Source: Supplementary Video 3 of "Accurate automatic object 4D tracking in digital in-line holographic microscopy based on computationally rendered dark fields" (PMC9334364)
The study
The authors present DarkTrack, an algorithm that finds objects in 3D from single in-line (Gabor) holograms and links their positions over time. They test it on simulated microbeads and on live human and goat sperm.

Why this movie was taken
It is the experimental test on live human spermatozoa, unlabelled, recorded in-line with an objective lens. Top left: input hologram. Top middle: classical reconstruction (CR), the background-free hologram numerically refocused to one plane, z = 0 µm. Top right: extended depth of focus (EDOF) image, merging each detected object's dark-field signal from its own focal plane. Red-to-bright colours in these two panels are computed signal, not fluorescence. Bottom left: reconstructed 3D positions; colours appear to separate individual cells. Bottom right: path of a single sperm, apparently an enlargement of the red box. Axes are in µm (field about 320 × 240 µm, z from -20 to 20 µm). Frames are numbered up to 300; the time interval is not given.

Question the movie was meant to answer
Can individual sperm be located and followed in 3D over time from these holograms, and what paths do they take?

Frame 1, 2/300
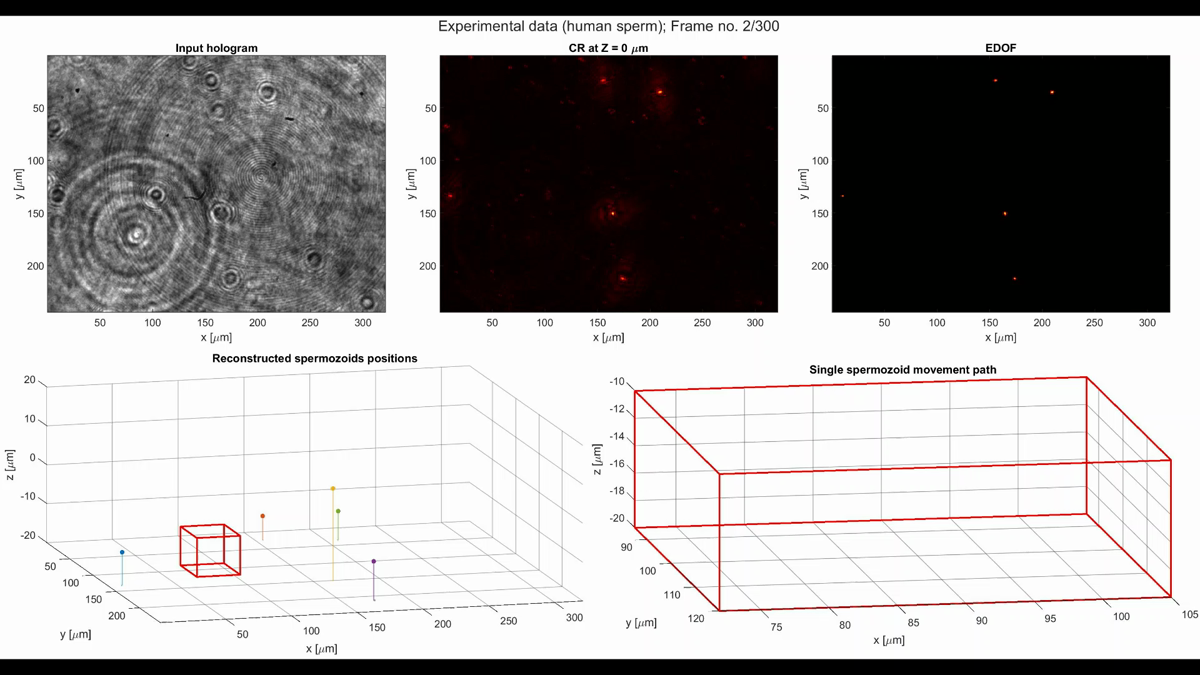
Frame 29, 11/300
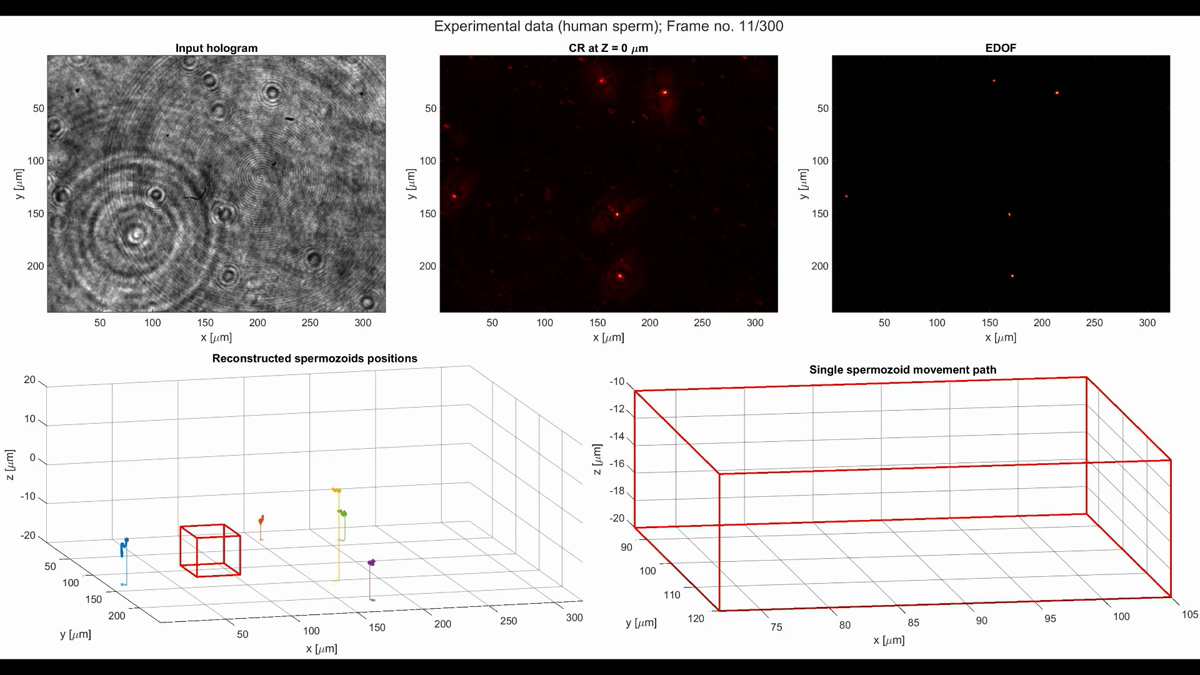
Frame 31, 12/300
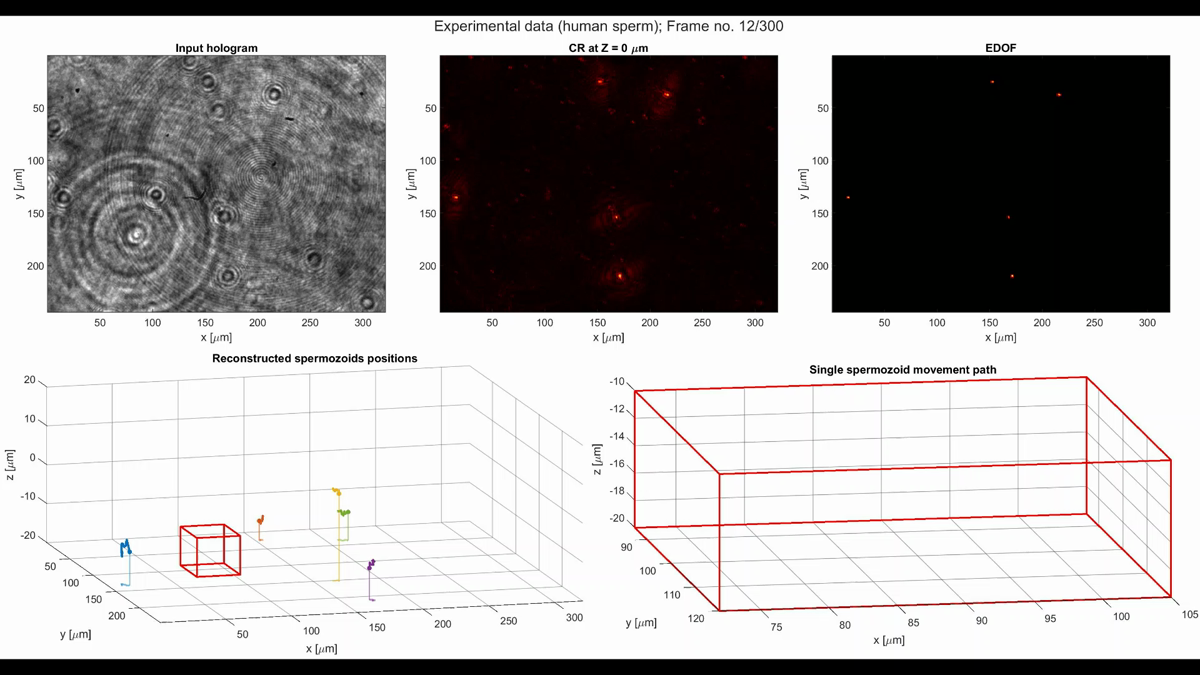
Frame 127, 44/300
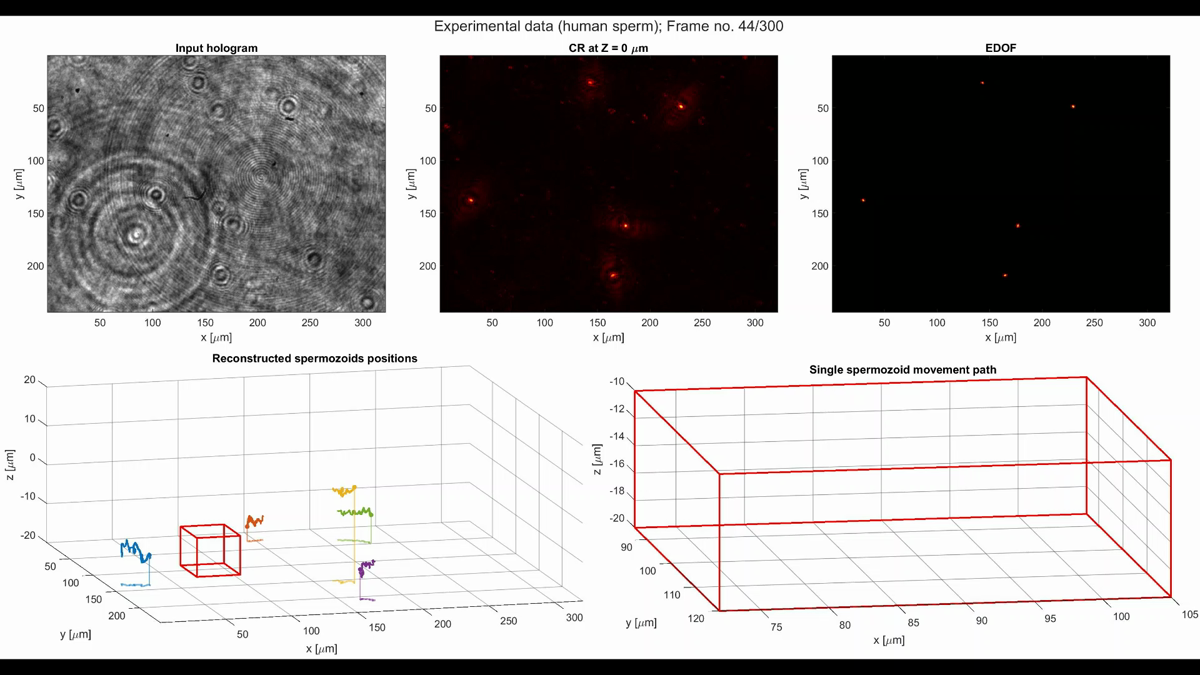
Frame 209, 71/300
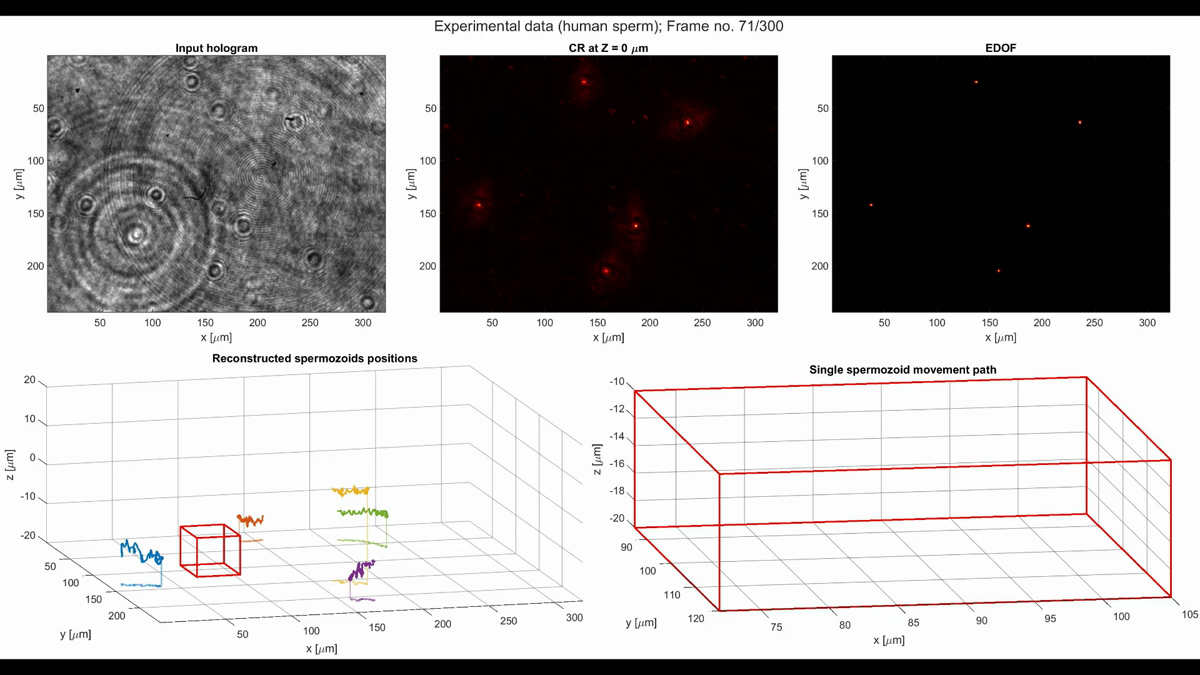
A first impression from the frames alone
Sperm at one depth curve in opposite senses, so depth alone does not set turning direction. In image coordinates with y increasing downward, the fourth cell turns clockwise: lower x, lower y, higher x, then higher y, about 240°. The central cell turns counterclockwise by about 220°, roughly 17 µm higher. That contrast alone could come from two facing surfaces. However, the low-x cell, at about the fourth cell's depth, also bends counterclockwise, from higher x to lower y, by frame 273. The early course of the fastest cell bends clockwise and then partly reverses. So a simple rule that a nearby wall fixes the turning sense does not fit. A beat bias that differs between cells, perhaps set by which flat face of the head is up or by a head-midpiece bend, is inferred. Non-rolling mouse sperm are reported to circle according to head face (PMC4354980).

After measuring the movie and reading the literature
One sperm turns against its neighbours, then reverses
Of four human sperm swimming at about the same depth, one curved the opposite way for about a third of the film and then reversed, which rules out only the strictest rule that the nearest glass surface sets the turning direction.

What this movie cannot test comes first. It does not resolve the flagellum or head face, and the walls are not located, so the proposed cause (head face or midpiece bend) is untested.

Sperm held near glass often swim in arcs. If depth alone fixed the turning sense, cells at one depth would all bend the same way. I tracked all five human sperm. On screen the fourth cell turns about 236 degrees clockwise and the central cell about 225 counterclockwise. The low-x cell bends slightly clockwise, then about 91 degrees counterclockwise, then about 53 clockwise, a net of only 19.

I measured depth from the 3D plot and by refocusing the hologram panel. The two agree (r = 0.99), although both start from the same holograms. Four cells form a lower layer; the central cell lies about 20 um away, assuming water.

In 4 of 11 simultaneous pairs of lower cells within 1 um of depth, the curvatures are opposite (3 of 11 with light smoothing). The clearest is clock 90-120: low-x near +3 degrees per um, the fourth cell near -4. The first reader's exception is therefore real. But every opposite pair involves low-x, so it is 1 of 4 lower cells.

Much speaks the other way. The other 7 or 8 pairs agree. Lower cells are clockwise in 25 of 34 windows, and 3 of 4 are net clockwise, including the top cell, which the reader did not cite. The upper cell is counterclockwise in 10 of 10. That is what a mirrored wall bias would give, though with one upper cell it proves nothing. Of ten static particles, five focus near two possible surfaces and five do not. A trend of curvature with height is weak within cells (rho = 0.30, p = 0.08).

Mixed senses are already published. Human sperm within 1 um of one surface go clockwise in 56-75% of cases. A roll reverses circling in mouse and bull. Human sperm roll one way at both surfaces, which leaves a wall bias possible.

The goat movie shows 18 counterclockwise and 11 clockwise tracks, without depth. The source paper plots these human paths in Fig. 4c and comments only on spiral trajectories; Fig. S2 shows optics only.

Verdict: the observation is confirmed for one cell of four; only a strict depth rule falls; the cause is untested; the phenomenon is already known. What is left is one human cell reversing its turn.

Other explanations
1. Facing walls set a mirrored bias that low-x escapes for a time (about 30%). For: 25 of 34 lower windows CW, 10 of 10 upper windows CCW; two swimmer layers about 20-25 um apart; human sperm roll one way at both surfaces, which could mirror turning (inference). Against: one upper cell only; low-x about 91 deg CCW in the lower layer. Static particles: 3 of 10 focus at 98-100 um, 2 of 10 at 125-127, but 5 of 10 elsewhere (71-141), so no wall is established.
2. Small height changes set the sign (about 10%). For: rho = +0.47 over 34 windows; the lowest late low-x windows (100.6-101.5 um) are CW. Against: autocorrelated windows inflate that; within cells rho = 0.30, p = 0.08; opposite signs at matched height.
3. Random drift of heading, flow or a passing cell (about 7%): cannot be excluded for the low-x and fast bends; less likely for the two large, mainly one-way arcs.
4. Depth artefact or chamber tilt (about 3%). Against: two depth measures agree. They share the same holograms, so they are not fully independent, and the three static particles agreeing within 1.2 um were picked from ten, so tilt is only weakly constrained.

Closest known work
PMC4667638 (opened, passages), nearest: human sperm within 1 um of one surface go clockwise in 56%, 68% and 75% of cases as viscosity rises (20, 100, 250 mPa.s), so both senses coexist at one depth. Differs: viscous medium, 2D slither mode, n = 126-128 per condition, one surface. Left as new here: only a single human cell reversing its sense within a film at nearly constant height, cause unknown.
PMC4354980 (opened, passages): non-rolling mouse sperm circle by head face (more than 50 cells); a single roll reverses it. Differs: mouse, head face seen.
PMC13187331 (opened, passages): bull sperm trapped at pillars, 85% CCW; rolling reverses the sense. Differs: bull, polymer medium.
PMC8249298 (opened): human sperm roll one way at lower (8 cells) and upper (10 cells) surfaces; averaged paths almost straight, unlike here.
PMC10729817 (opened, passages): conserved rotation sense in rotating human sperm; not path turning.
PMC4031982 and PMC4804285, opened, passages: rheotaxis; no matched-depth turning result found.

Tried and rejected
First affine guess for the 3D panel (residuals up to 3 px) replaced by a fit to floor traces. Central-cell drops to about -1 um rejected, because refocusing holds 122-125 um. Pooled curvature-height correlation not accepted (within cells rho = 0.30, p = 0.08). Static particles as wall markers not accepted (5 of 10 off both levels). Goat depth per track not attempted: crowded trails, coarse hologram panel. Frame rate and viewing side not known, so no speed and no absolute handedness.

